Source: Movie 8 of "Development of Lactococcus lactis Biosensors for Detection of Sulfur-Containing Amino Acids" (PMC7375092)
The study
The authors build strains of the bacterium Lactococcus lactis meant to report methionine or cysteine, and test them on other lactococcal strains.

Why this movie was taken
It is one of a set of co-cultures testing the methionine biosensor with different partner strains. WTmet, the biosensor, makes GFP constitutively (green), needs methionine to grow and lacks the Opp and DtpT peptide transporters and the PrtP proteinase. The partner, IPLA838 (L. lactis subsp. lactis biovar. diacetylactis), carries no GFP (dark cells) and has the proteinase needed to use casein. Both grow on a thin agarose layer of CDMcasein, with casein, glucose and all amino acids except methionine, at 30°C. Single panel, overlay of bright-field and GFP channels. Scale bar 15 µm. No clock is printed; frame interval and total duration are not stated.

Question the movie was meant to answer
Does the green biosensor strain grow when cultured beside IPLA838 without added methionine, and how do the two cell types compare over time?

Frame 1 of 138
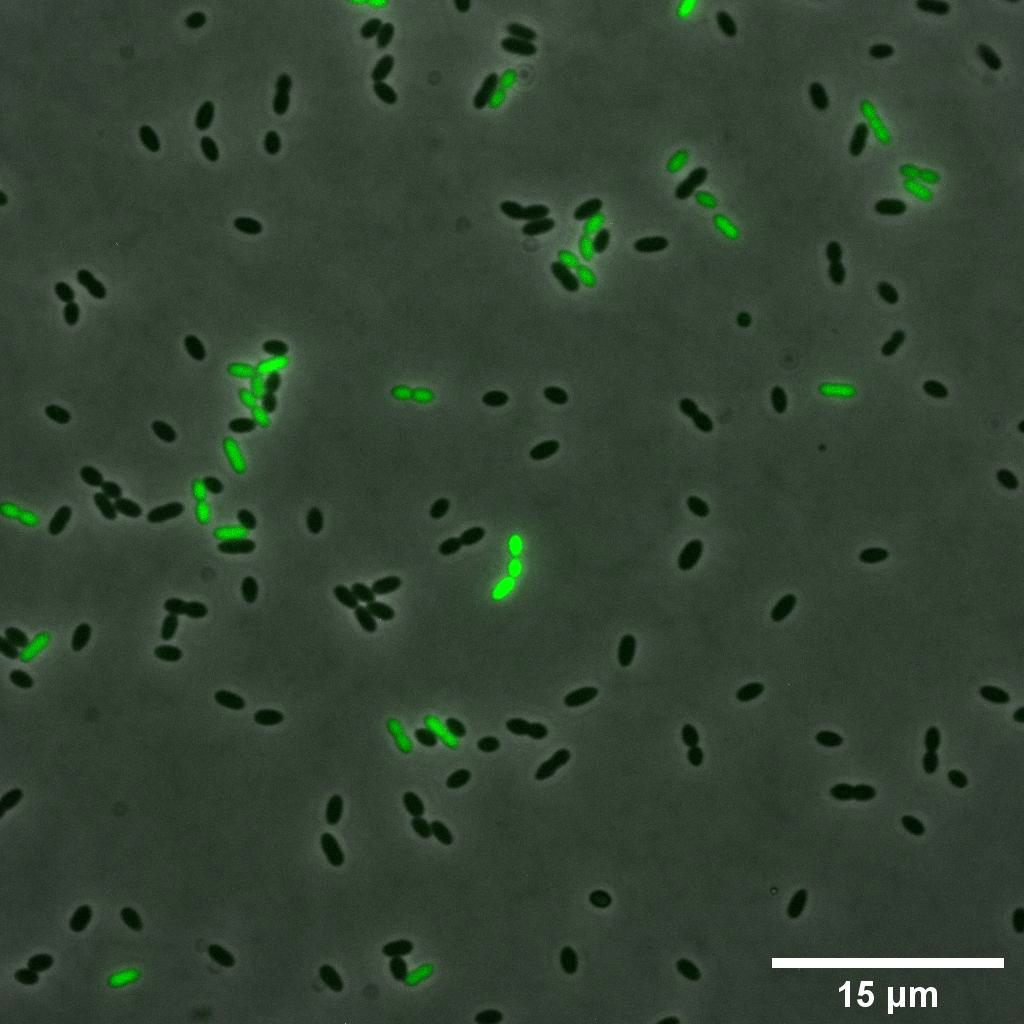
Two strains of Lactococcus lactis share a thin agarose layer that contains casein but no free methionine, and the experiment asks whether one can feed the other. The partner, IPLA838, carries the proteinase needed to use casein. In lactococci generally, this wall-anchored enzyme cuts casein into peptides, which transporters import and intracellular peptidases break down to amino acids. Some of these can leak back out. The biosensor, WTmet, lacks PrtP, Opp and DtpT, so it can neither digest casein nor use those routes to import peptides. It should therefore grow mainly on free methionine released nearby. Because its GFP is constitutive, fluorescence identifies the strain, and the readout is growth and division.

At the start the cells are sparse, so there is ample room to divide and most neighbours are still micrometres apart. Non-fluorescent IPLA838 cells clearly outnumber WTmet. Both strains appear as ovoid single cells, pairs and short chains, some constricted at mid-cell, which shows divisions begun or recently finished, perhaps before plating. Several WTmet cells look longer and slimmer than IPLA838. One WTmet chain of three is much brighter than the rest, probably reflecting variable GFP content rather than more methionine. Some WTmet cells touch IPLA838 and others sit apart, so the field can also hint at whether proximity matters. One frame cannot yet show growth.

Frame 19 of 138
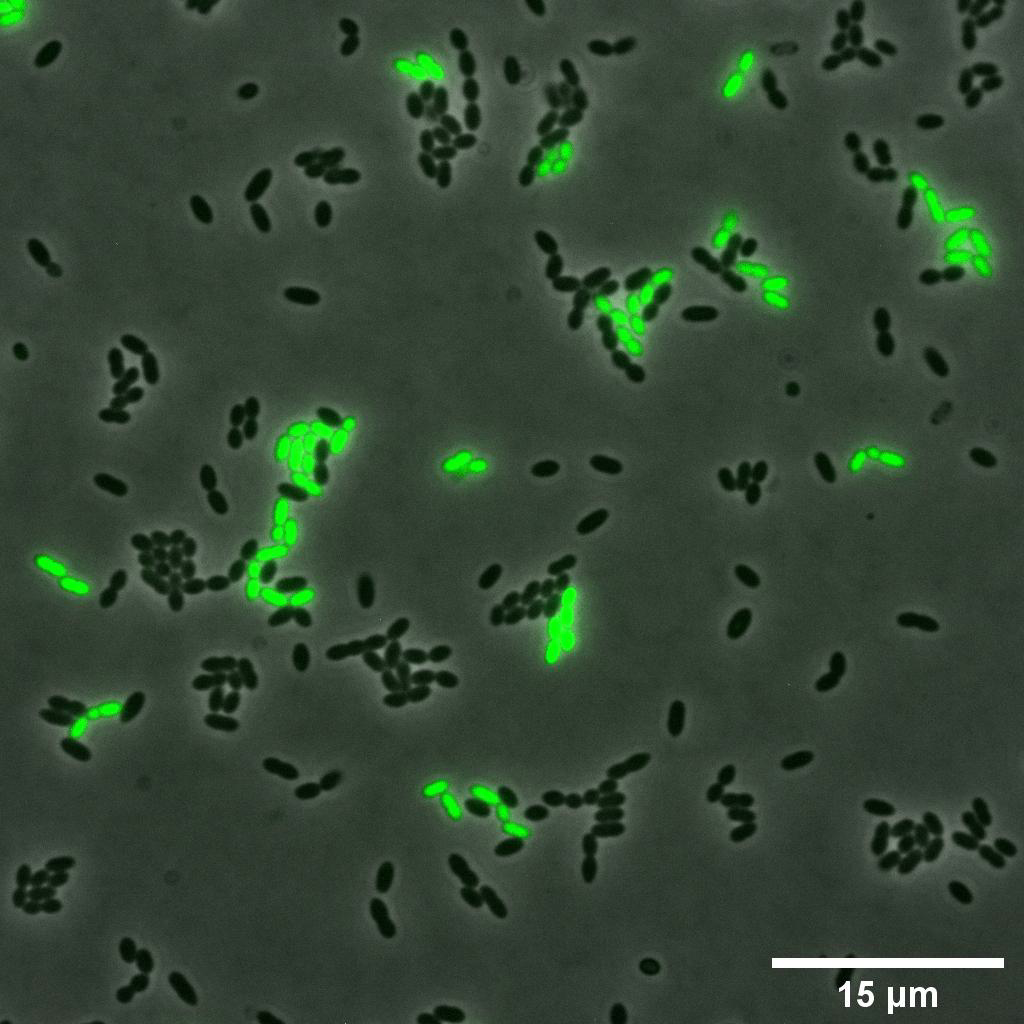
Both strains are growing, but IPLA838 is pulling ahead unevenly. Some IPLA838 founders have built microcolonies: the cells beside the bright WTmet chain went from about three to about ten, and a group of five roughly doubled or more. Others, including the two singles near the isolated WTmet pair, have hardly divided, so they may be in long lag or not viable.

WTmet has managed about one round of division in many places. The bright chain of three reached about five, mostly early, then nearly stalled. That pattern fits growth on stored or carried-over methionine, with little yet supplied by the partner. The isolated pair also gained about a cell, so contact with IPLA838 was not required. WTmet fluorescence rose, probably because GFP kept accumulating or maturing while slow growth diluted it less.

One IPLA838 pair faded to pale ghosts, consistent with lysis, which could release peptides and amino acids.

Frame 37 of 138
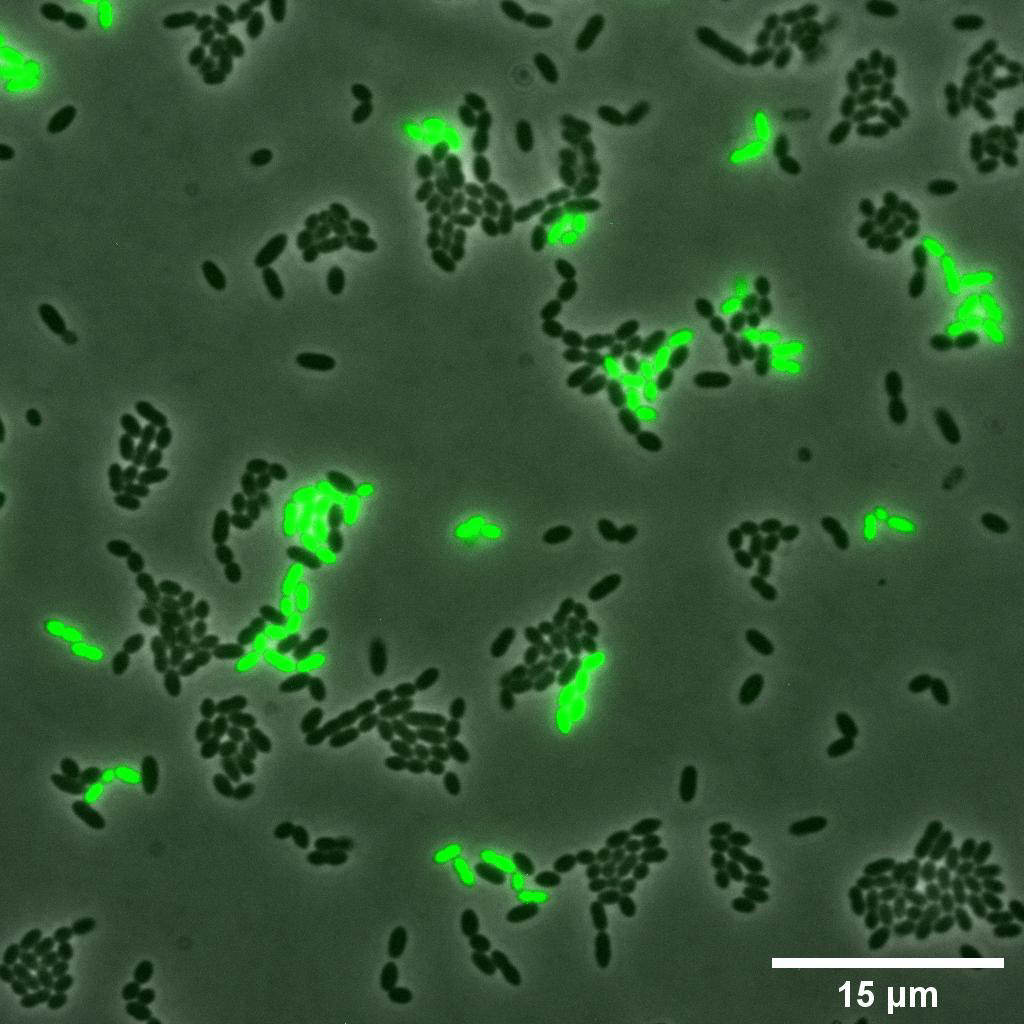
IPLA838 keeps multiplying while WTmet has almost stopped. Actively growing IPLA838 microcolonies now cover about one and a half to two times their earlier area: the cells beside the bright WTmet chain went from about ten to about twenty, and two neighbouring groups merged into one dense sheet. This steady growth without free methionine fits a supply from casein peptides, though some methionine synthesis cannot be excluded. One of the two slow singles near the isolated WTmet group has now divided, so lag explains that cell better than death. Other founders remain single.

WTmet as a whole gained only about a fifth in area, much of it late in the interval: the bright chain stays at about five or six cells and the isolated group at about three, while the separate pair has mainly deepened its constrictions, as if finishing divisions already begun. Contact with expanding IPLA838 gives no clear advantage so far. IPLA838 probably imports most peptides and retains most methionine, leaving too little outside for WTmet. GFP may still accumulate in these barely dividing cells, but the background signal rose too, so brightness alone cannot show it.

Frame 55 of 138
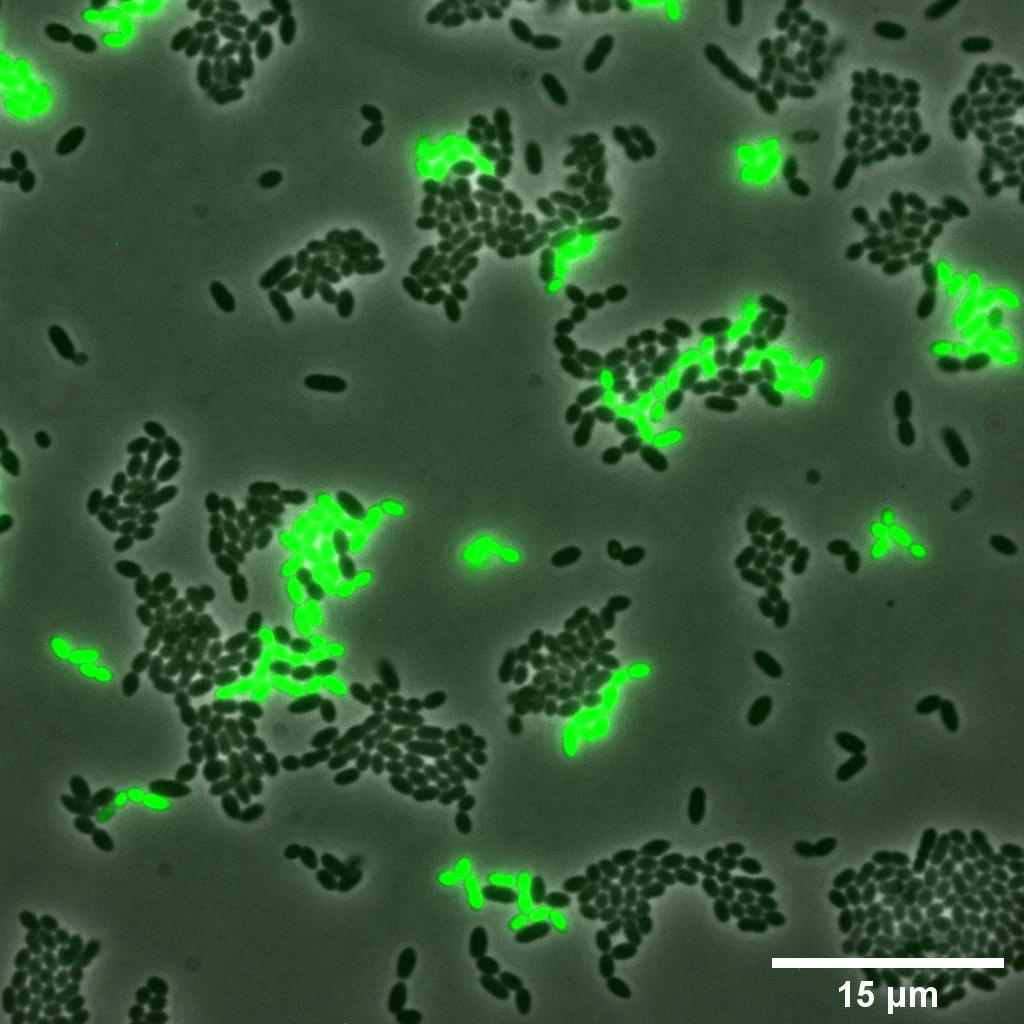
WTmet has resumed growth and now keeps pace with IPLA838, so the biosensor is no longer falling behind. WTmet as a whole covers about half as much area again as at the start of the interval, while most IPLA838 microcolonies grew by about a third to a half, slower than before. The trio of WTmet cells near the late-dividing IPLA838 single went from three to about five, the cluster from the bright chain spread by about half, and an open chain became a compact cluster; the isolated group gained only about one cell. Resumed division after a near stall makes carried-over methionine less sufficient as an explanation and suggests that a little methionine is now leaking into the agarose. Gains in cells both touching and apart from IPLA838 fit a small diffusible nutrient.

More IPLA838 microcolonies have merged, while many single founders still have not divided.

One WTmet cell in a short chain abruptly lost most of its GFP early on and stayed as a dim outline, consistent with membrane rupture and cytoplasmic leakage. Such lysis, in either strain, could add peptides and amino acids locally.

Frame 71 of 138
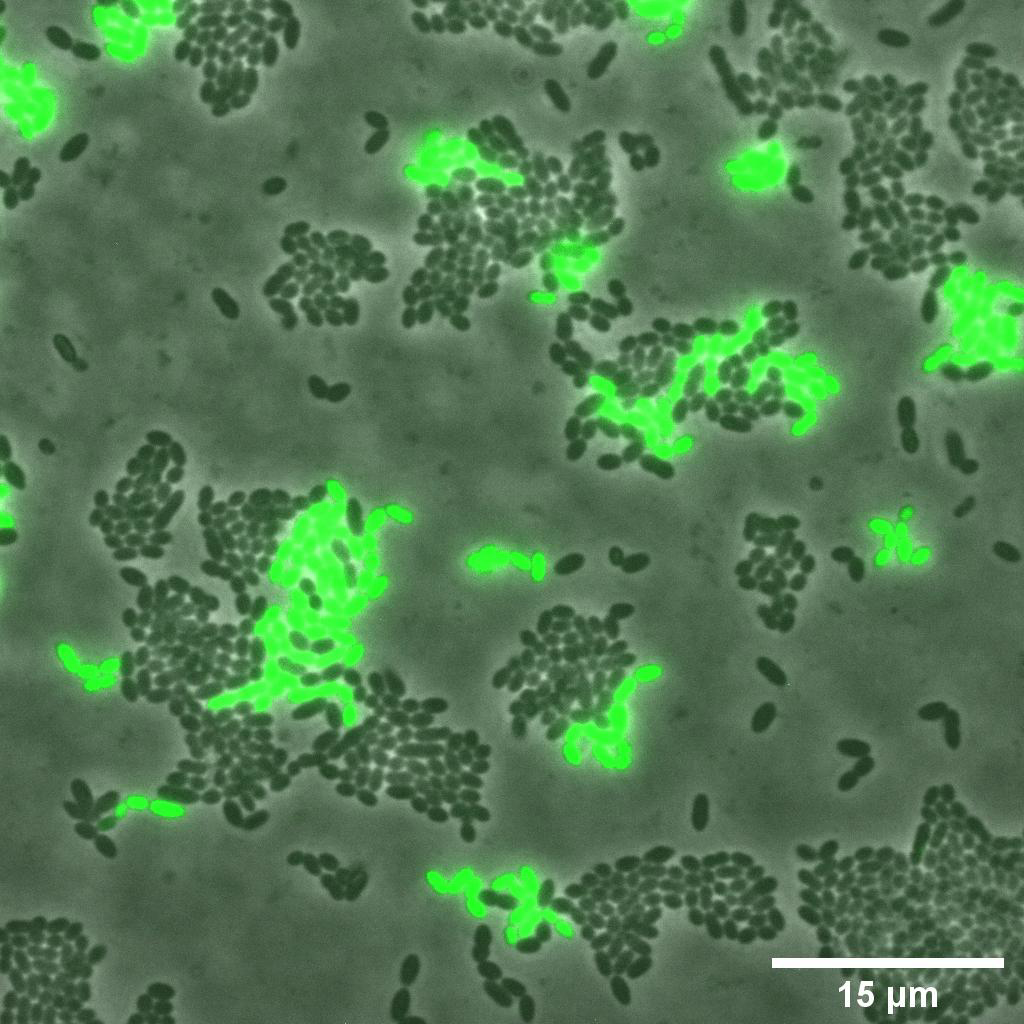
WTmet is now expanding faster than IPLA838, which is losing speed. WTmet as a whole covers about 40% more area than at the start of the interval, and its clusters gain similarly whether they lie among IPLA838 or apart. Two WTmet clusters lodged among IPLA838 microcolonies filled the gap between them and fused into one patch. The isolated group went from about four cells to about six: its end cell divided early, and late in the interval the outer daughter swung crosswise, still hinged at the pole. The trio-derived cluster gained a cell or two. Continued division of cells both enclosed and apart supports a small, diffusible methionine supply, though free methionine was not measured.

Most established IPLA838 microcolonies enlarged by only about a fifth to a third, and two more merged. Local nutrient drawdown or lactic acid build-up could explain this. One long-undivided IPLA838 founder bent at mid-cell into a pair, so it was viable; many others remain unchanged.

The agarose itself starts to turn bright and mottled, and even non-growing IPLA838 looks paler against it, so this is not evidence of lysis. Casein beginning to aggregate as lactic acid lowers the pH would produce such a change, but pH was not measured.

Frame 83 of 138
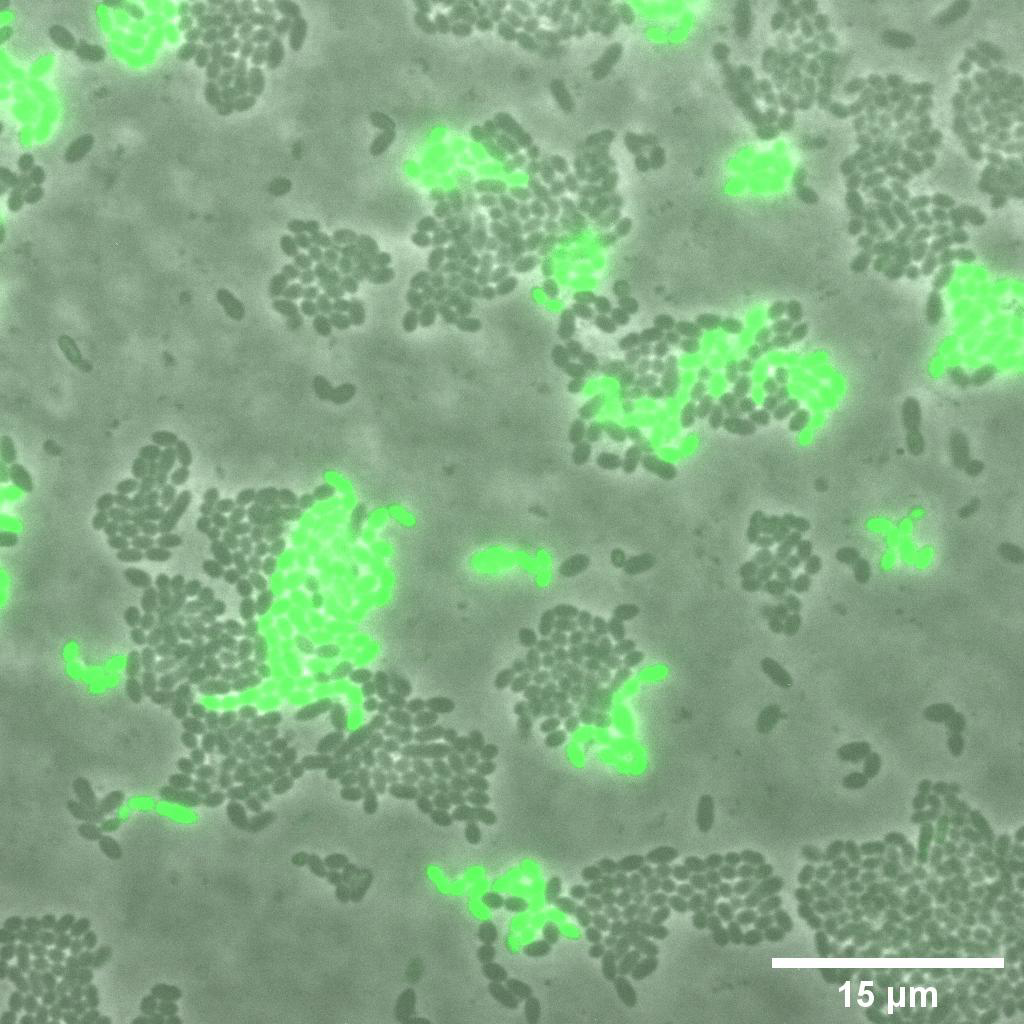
IPLA838 has almost stopped multiplying in most of its microcolonies, while WTmet still adds about a fifth to its area, so the biosensor keeps its lead in growth although it is much less numerous. Most separate IPLA838 microcolonies keep nearly the same outlines and cell arrangements; the largest one, at the field's edge, still creeps outward by nearly a fifth. Lactic acid build-up or exhaustion of a shared nutrient such as glucose could be responsible, but because WTmet continues, a limit specific to IPLA838, including its supply of usable peptides, is also possible. The agarose turns strongly bright and mottled over this interval, which would fit casein aggregating in accumulating acid; this is a guess, since pH was not measured.

The largest WTmet patch pushes outward on its free side, clusters beside IPLA838 broaden modestly, and the end cell of the isolated WTmet group lengthens. Slow growth in both settings fits continued uptake of a little free methionine; IPLA838 may consume less of it now, leaving more for WTmet. IPLA838 cells enclosed by WTmet are masked by GFP glare, so they are not necessarily lost.

A few formerly dark cells now show faint fluorescence, possibly autofluorescence of damaged cells, but the rising background makes this uncertain.

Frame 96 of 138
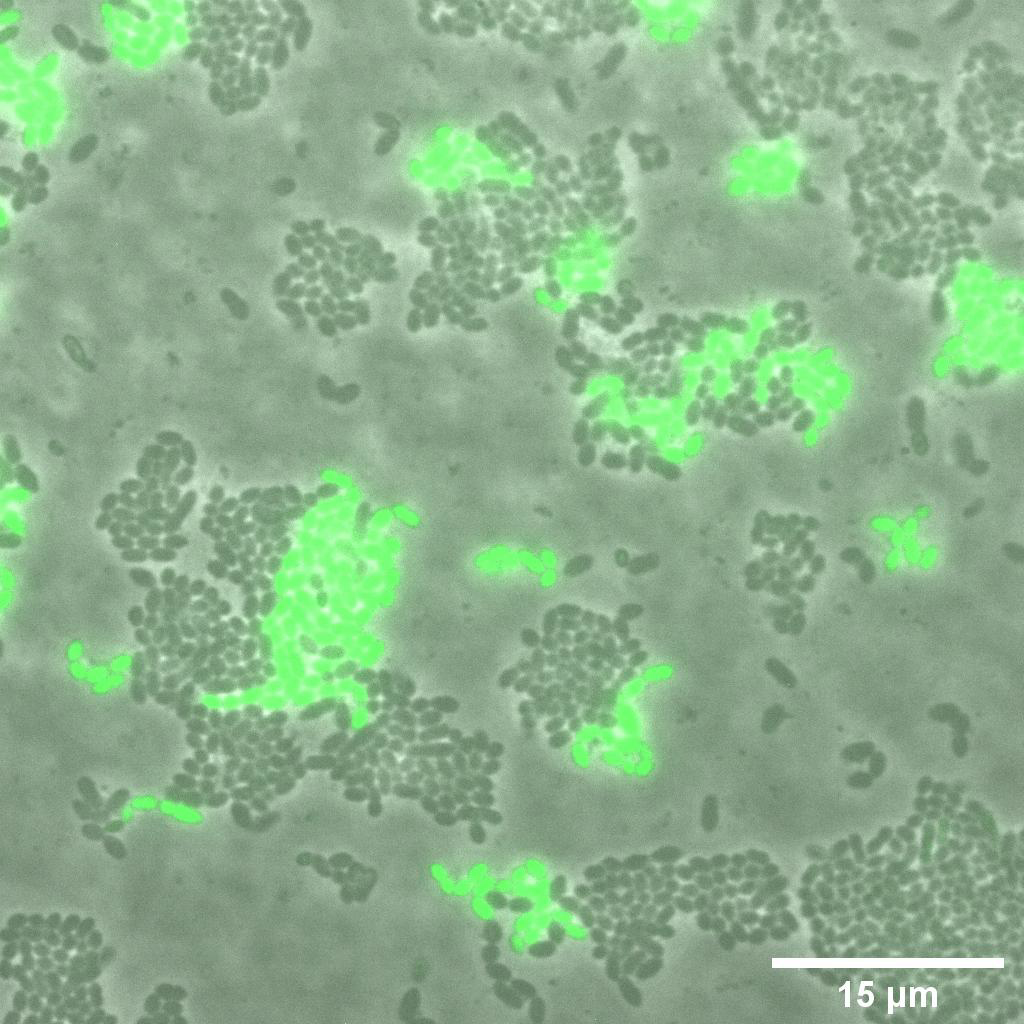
WTmet has now nearly stopped expanding too, so both strains appear to be entering a stationary-like state. The largest WTmet patch and the clusters beside IPLA838 keep almost the same footprint, and most IPLA838 microcolonies and undivided founders are unchanged. The exception is the largest IPLA838 microcolony, at the field's edge, where cells still shift and its margin creeps outward slightly. WTmet's lead in growth has therefore largely faded. A limit shared by both strains, such as lactic acid or exhausted glucose, now looks more likely than one specific to IPLA838, although a dwindling methionine supply could also stop WTmet.

WTmet cells show clearer boundaries: the crosswise end cell of the isolated group now looks like two rounded daughters, probably completing a septum with little new growth. Lower GFP glare also sharpens these boundaries, so other apparent divisions are uncertain. The dimming could be photobleaching or acid quenching of GFP; cells keep their shape and label, which argues against widespread lysis. An IPLA838 cell inside the patch is also clearer, supporting masking rather than loss.

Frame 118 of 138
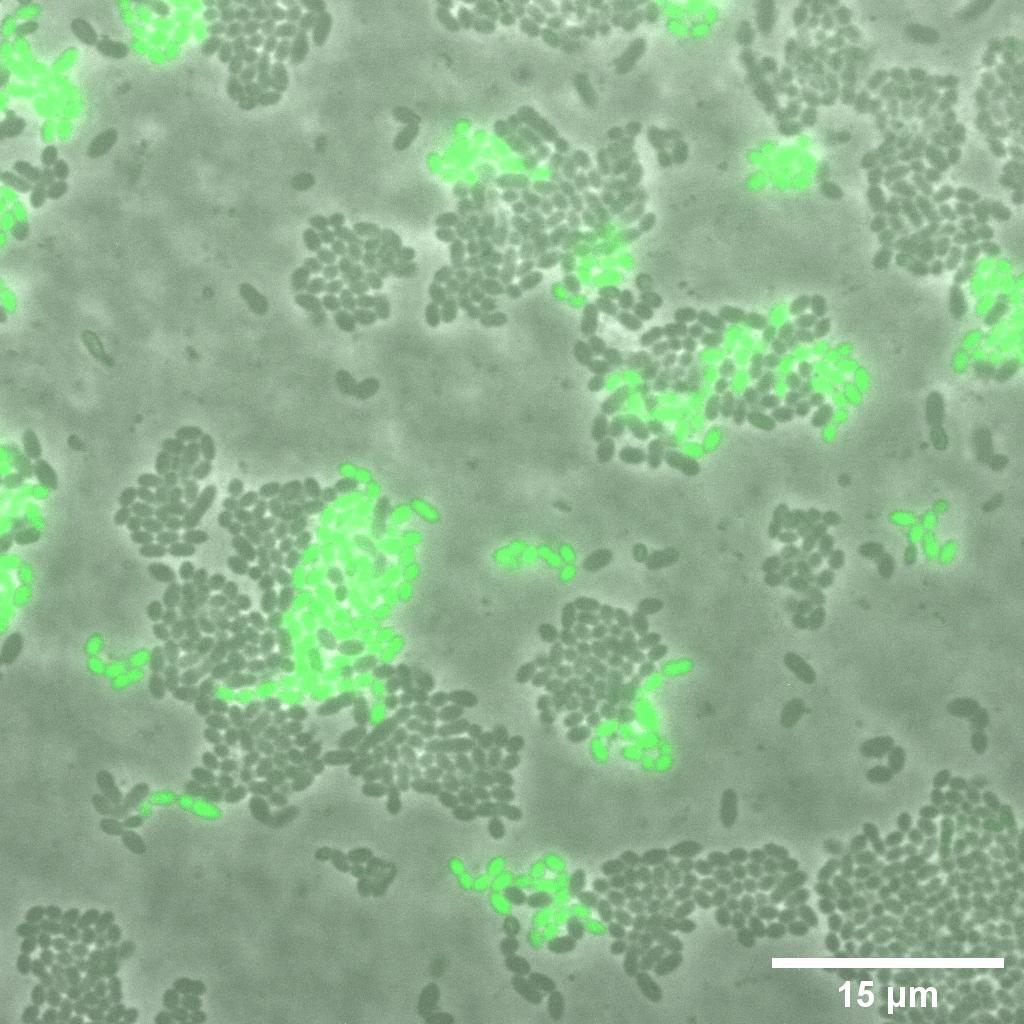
Both strains remain in a stationary-like state. The outlines and cell arrangements of nearly all IPLA838 microcolonies, undivided founders and WTmet patches are unchanged; the common displacement of all cells is stage drift. Only at the margin of the largest IPLA838 microcolony do a few cells still divide and shift. Nothing suggests that WTmet has regained a usable methionine supply.

One WTmet cell probably died. In the small branched cluster apart from the large patches, a cell lost nearly all its GFP and persists as a dim, shortened body while its neighbours stay bright. The GFP signal was overexposed across the field for most of this interval, so whether the loss was sudden or gradual cannot be told. Because only that cell changed so strongly, photobleaching or general acid quenching cannot explain it; membrane rupture and leakage of GFP probably can, perhaps through autolysis or prophage activity. It resembles the earlier single-cell loss and suggests occasional death.

A dark cell also appears within the WTmet patch at the field's edge, but that could be an IPLA838 cell unmasked by falling glare. Overall GFP dimming continues and sharpens boundaries, so apparent new septa are weak evidence of division.

